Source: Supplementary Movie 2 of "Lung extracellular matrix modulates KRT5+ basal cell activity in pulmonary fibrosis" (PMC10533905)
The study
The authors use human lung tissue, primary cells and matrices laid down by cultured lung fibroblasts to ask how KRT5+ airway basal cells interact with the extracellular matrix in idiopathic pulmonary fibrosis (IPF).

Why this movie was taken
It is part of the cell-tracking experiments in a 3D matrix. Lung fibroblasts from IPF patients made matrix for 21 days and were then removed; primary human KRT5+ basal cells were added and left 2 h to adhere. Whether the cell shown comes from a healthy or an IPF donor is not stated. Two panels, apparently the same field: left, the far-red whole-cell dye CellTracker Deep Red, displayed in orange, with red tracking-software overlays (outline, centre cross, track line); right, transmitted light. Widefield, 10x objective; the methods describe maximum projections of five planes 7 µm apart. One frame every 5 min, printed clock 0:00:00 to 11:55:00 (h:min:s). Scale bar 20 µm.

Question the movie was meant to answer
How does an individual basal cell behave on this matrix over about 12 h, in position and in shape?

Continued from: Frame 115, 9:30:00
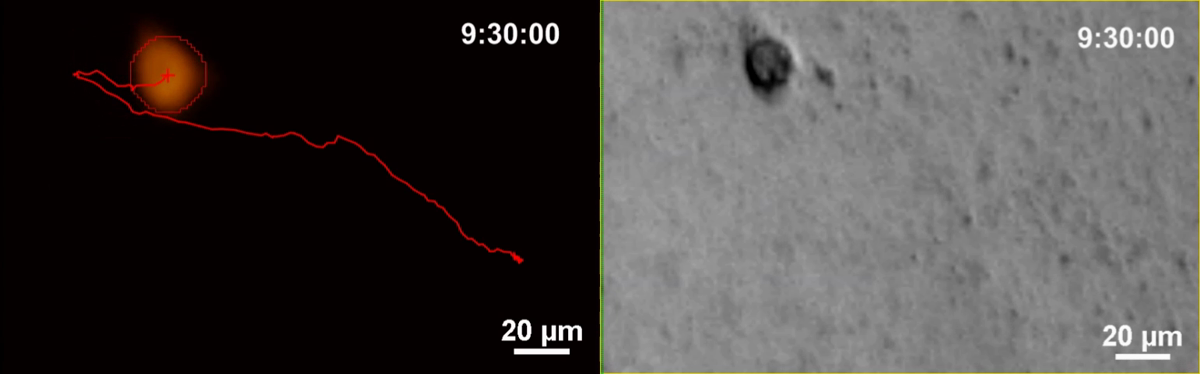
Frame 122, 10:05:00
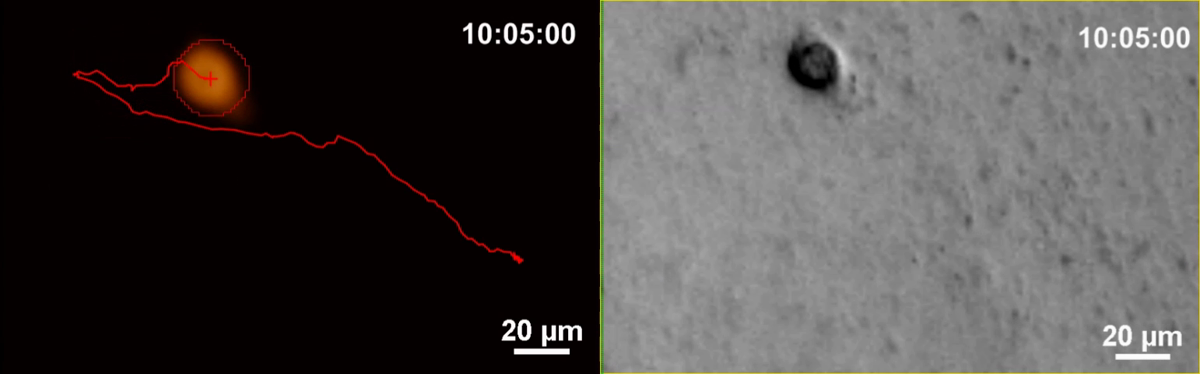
The basal cell abandons the flank protrusion it had just begun to follow and installs a new front on the side of the nearby dark matrix mark, resuming its retreat. It first shifts about 5 µm along the flank by 9:40, then bends away. Meanwhile a CellTracker fringe forms obliquely ahead and by 9:55 is a broad, dim process. From then the body speeds up towards it, from about 2 to 4–5 µm per 5 min, and is still moving fast at 10:05 with the fringe present. Net travel is about 17 µm in 35 min.

Two protrusions probably competed, and the one with firmer matrix grip kept actin assembly and took the actomyosin pull.

The mark, drawn slightly towards the cell at 9:25, is shifted about 2 µm the other way by 9:55 as the new process arrives, and then gives way to scattered specks as cell and process cover the site. The front is probably pushing, covering or loosening matrix or debris there. That strengthens the case for physical contact, but not specifically for pulling; light refracted through the thin front, or focus, could also break up the mark's image.

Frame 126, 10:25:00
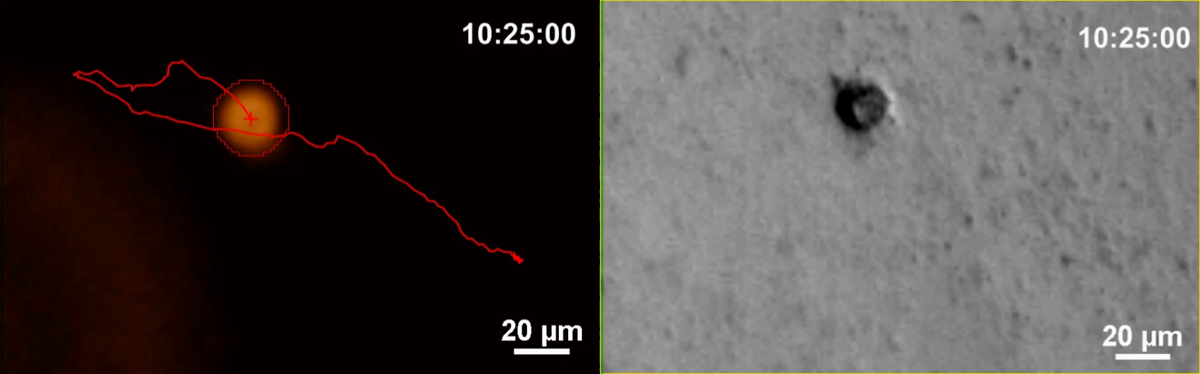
The basal cell now makes its fastest run yet behind the front it has just chosen. Its body covers about 21 µm in 20 min, roughly 63 µm/h, in even steps of 5–6 µm, leaving it about 98 µm from its start. Its dim CellTracker fringe stays ahead but swings gradually to one side, and the path curves the same way by about 20°. Actin assembly has therefore probably shifted along the same front, with steady actomyosin pull and easy rear release, rather than a rival protrusion forming.

The body becomes rounder and heads steeply towards its outward route, still about 16 µm away. It passes straight over the site of the dark matrix mark, so whatever lies there is no obstacle. By 10:25 a small dark point projects from the rear in transmitted light. It lies within about 4 µm of the mark's earlier position, so it is probably the mark itself coming out from under or behind the cell, perhaps still touching a late-releasing rear adhesion.

The broad glow to one side at 10:25 is probably an out-of-focus labelled cell or debris drifting above the matrix, with no contact visible.

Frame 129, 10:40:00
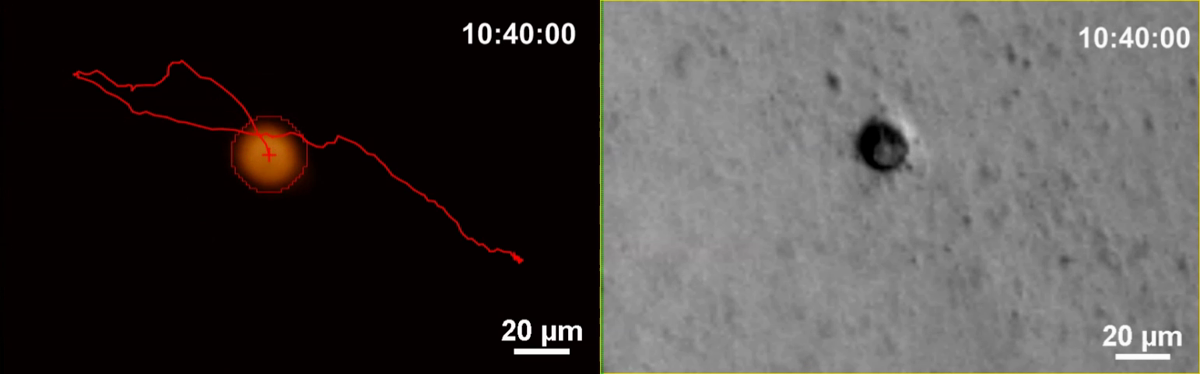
The basal cell continues its fast run and reaches its own outward route at about 10:40, meeting it at a steep angle. Its body covers about 17 µm in 15 min, roughly 68 µm/h and the fastest of the movie so far, with steps easing from about 6 to 5 µm, and now lies about 82 µm from its start. It has not yet turned along the route, so nothing so far shows guidance by matrix there or by any trail the cell left.

The body stays nearly round while the leading CellTracker fringe becomes very faint and by 10:40 lies mostly on one forward flank. Actomyosin has probably drawn the body over most of its front, as in the earlier compact run. A thin lamella could still provide grip, but low-adhesion migration remains possible.

The dark point at the rear stays put as the cell departs and holds no visible dye: it is the matrix mark the cell has just crossed. It is compact again about 3 µm from where it first lay, but covers only about half its former area, so the passage probably shifted and stripped or thinned some of it. The broad glow shifts away and is gone by 10:35, supporting a drifting object rather than a neighbour.

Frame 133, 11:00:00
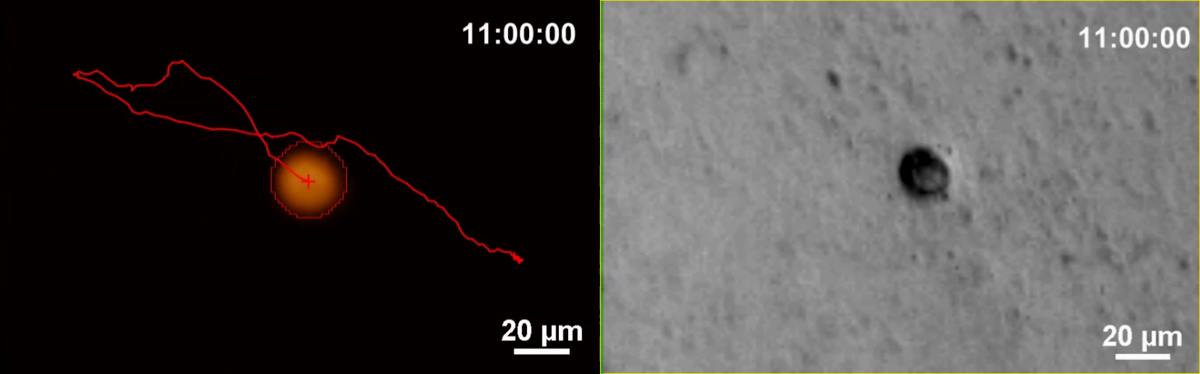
The basal cell crosses its outward route and turns again while running fast, this time towards the flank where its last CellTracker fringe lay at 10:40. The body takes slightly shorter steps of about 4 µm around 10:45 as the path bends, then steps of 4.5–5 µm. Net travel is about 18 µm in 20 min, roughly 55 µm/h, on a heading about 20–25° from that at 10:40, leaving it about 64 µm from its start.

Even a barely visible front therefore seems able to steer, probably because local actin assembly and grip bias where actomyosin draws the body. The fringe is still faint at 10:50 but almost gone by 11:00, and the body stays nearly round, so low-adhesion migration remains possible.

The cell now runs roughly parallel to its outward path, about 8 µm to the other side of it. Turning into line just after crossing would fit guidance by aligned matrix there, but a parallel heading alone does not show it.

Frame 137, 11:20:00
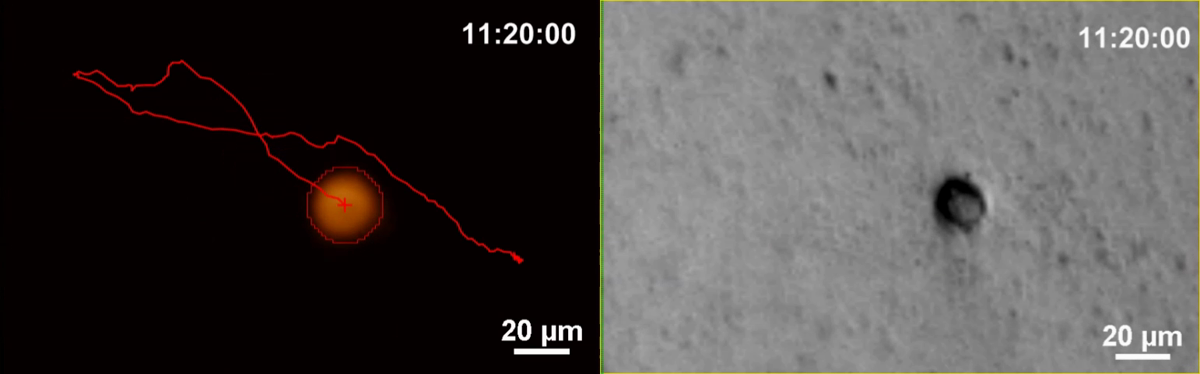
The basal cell stops turning and holds its new course at a steady speed. Against matrix marks it covers about 18 µm in 20 min, roughly 53 µm/h, in even steps of about 4.5 µm, with only small zigzags comparable to field jitter, leaving it about 46 µm from its start. The tracker steps appear to shorten, but that reflects drift of the dye panel.

The body stays nearly round, and CellTracker shows only a trace of dye ahead and to one side. Constant speed without stretching, unlike 6:35–6:50 and 7:10, suggests that front grip, contraction and rear release are balanced, or that the cell holds the matrix only weakly. Matrix texture ahead shows no pull towards the cell like that seen around 4:25, which favours weak traction. Transmitted light shows a hazy grey patch beside the cell by 11:15–11:20. It could be a thin new protrusion, but matrix texture is equally possible without clear dye in it.

The cell stays about 10 µm to one side of its outward route and parallel to it. Aligned matrix could guide both journeys, but persistent internal polarity fits the straight course equally well.

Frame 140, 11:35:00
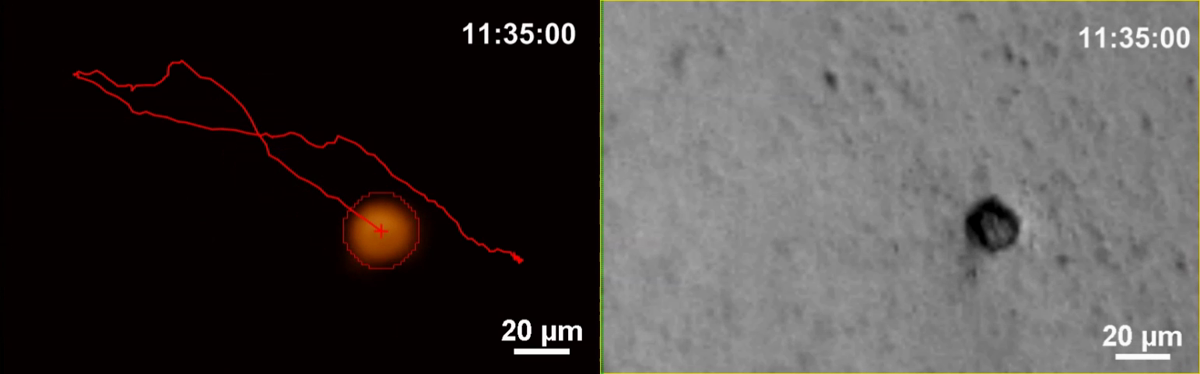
The basal cell keeps running fast on its straight course. Its body covers about 15 µm in 15 min, roughly 58–60 µm/h, close to its best earlier runs, and is now about 32 µm from its start. Its heading points slightly to one side of the start, so this is not a direct return.

The body stays nearly round, with a very weak CellTracker fringe ahead. The grey patch beside the cell now coincides with faint dye on the flank, making a thin side protrusion more likely than matrix texture alone. This patch stays almost fixed as the cell moves past, narrowing into a small dark feature at the trailing flank by 11:35. Probably the protrusion gripped the matrix but lost to the main front, and actomyosin is pulling the body away from it. Its weak restraint neither slows nor turns the cell, and retraction is not yet visible.

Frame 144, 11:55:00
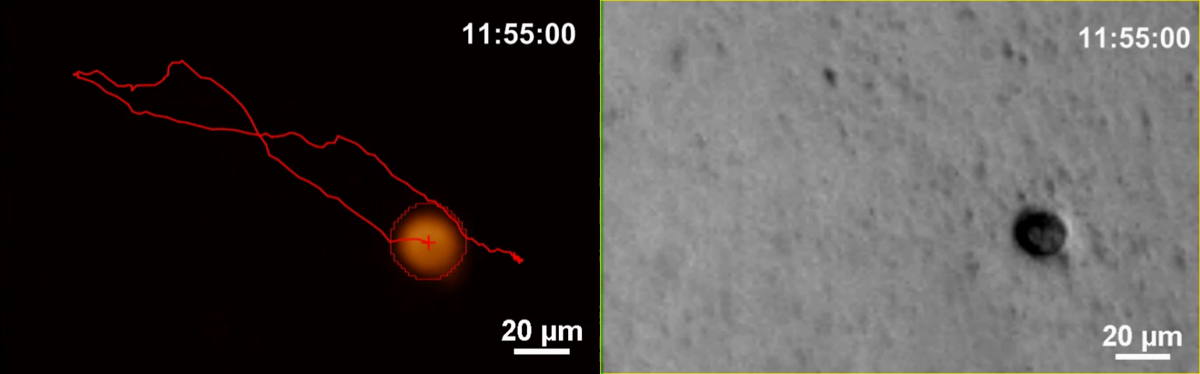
The basal cell lets go of its side protrusion and turns towards its starting area. At 11:40 its body is slightly angular, with faint CellTracker still on the protruding flank. Any sideways shift towards that flank is 1 µm or less against matrix marks, too small to call a turn. By 11:45 that dye and its grey counterpart in transmitted light are gone, the body is round, and the path has bent by some 35° the other way. Probably the protrusion's adhesions yielded to actomyosin contraction, while a weak new dye fringe ahead marks the replacement front.

Speed stays high: about 17–18 µm in 20 min, with steps of 4–6 µm. Measured against the matrix, the cell finishes only about 14 µm from its start, less than one body diameter, and within a few micrometres of its outward route; the tracker's longer gap includes drift of the dye panel.

Over 12 h this single cell travels more than 300 µm yet ends almost exactly where it began, neither spreading stably nor dividing. It migrates persistently but reversibly, probably through short-lived adhesions; whether the IPF matrix promotes this needs comparison with control matrix.

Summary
An airway basal cell moves by pushing out a front, gripping the matrix, pulling its body forward and releasing its rear; the actin, integrin and myosin roles are inferred. This cell begins round at 0:00, makes tentative protrusions and slips back about 8 µm by 1:20. It then polarises behind one front, stretching to about 35–40 µm and catching up in cycles (1:50–5:10). During this phase it visibly pulls the matrix ahead towards itself: a dark matrix mark moves nearly 6 µm by 4:50, then recoils as the rear frees and the narrow process is lost (by 5:25). The cell turns and runs faster as a compact body (5:50–6:30). After stalling about 163 µm from its start (7:30–7:45), it reverses. It tests competing protrusions (9:15–10:05), crosses over the dark mark, then runs at 50–70 µm/h after 10:05, nearly round with faint fronts. It crosses its outward route at about 10:40, runs parallel to it and ends about 14 µm from its start, without dividing or spreading stably.

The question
The cell migrates persistently but reversibly: more than 300 µm of path, but only about 14 µm net. Distances are measured against matrix marks in transmitted light, because the dye panel drifts by up to 20 µm relative to them; the tracker line alone suggests about 35 µm net. Its shape alternates between round, oval and teardrop, with a long leading process at 4:25 and compact bodies at 6:55, 10:25 and 11:55. For this individual, the movie answers position well once drift is allowed for, but shape only partly: thin lamellae, depth and adhesions are unresolved, and the tracker's constant circle does not measure shape. One cell of unstated donor type, without control matrix, cannot show what is typical or what IPF matrix causes.

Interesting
1. The cell pulls matrix largely elastically. The dark mark creeps towards the cell from about 2:20, by 3 µm at 4:25 and nearly 6 µm at 4:50, then returns to about 1 µm by 6:55 after the process has gone. Texture between mark and cell moves too, but distant marks barely do. Confidence is high for the displacement and moderate for the force path, since the contact is unresolved. Contractile cells in synthetic fibre matrices also stretch and release their surroundings (PMC6414652). Traction microscopy with labelled fibres, with and without blebbistatin, would test it. When the cell later passes over the mark (9:50–10:25), the mark is left some 2.5 µm from its original place and about half its area, so contact can also alter matrix or debris lastingly.

2. The fastest runs coincide with compact shape and faint fronts, and from 11:00 no comparable matrix pull is detected ahead. The cell may switch between strongly and weakly adhesive migration; rounded, weakly adhesive cancer cells likewise exert low traction (PMC10202939). The association is fairly clear here, but the mechanism is uncertain. Paxillin and F-actin reporters, at higher resolution, with integrin β1 blocking, could separate these modes.

3. The cell reverses without visible contact, then from 11:00 to 11:35 returns parallel to its outward route, about 10 µm to one side. This could reflect spontaneous repolarisation, a matrix boundary, aligned fibres or an unseen neighbour. Confidence in the reversal is high, in any cause low. A wider field, fibre imaging, a Rac reporter and comparison of many tracks with random-walk models would help.

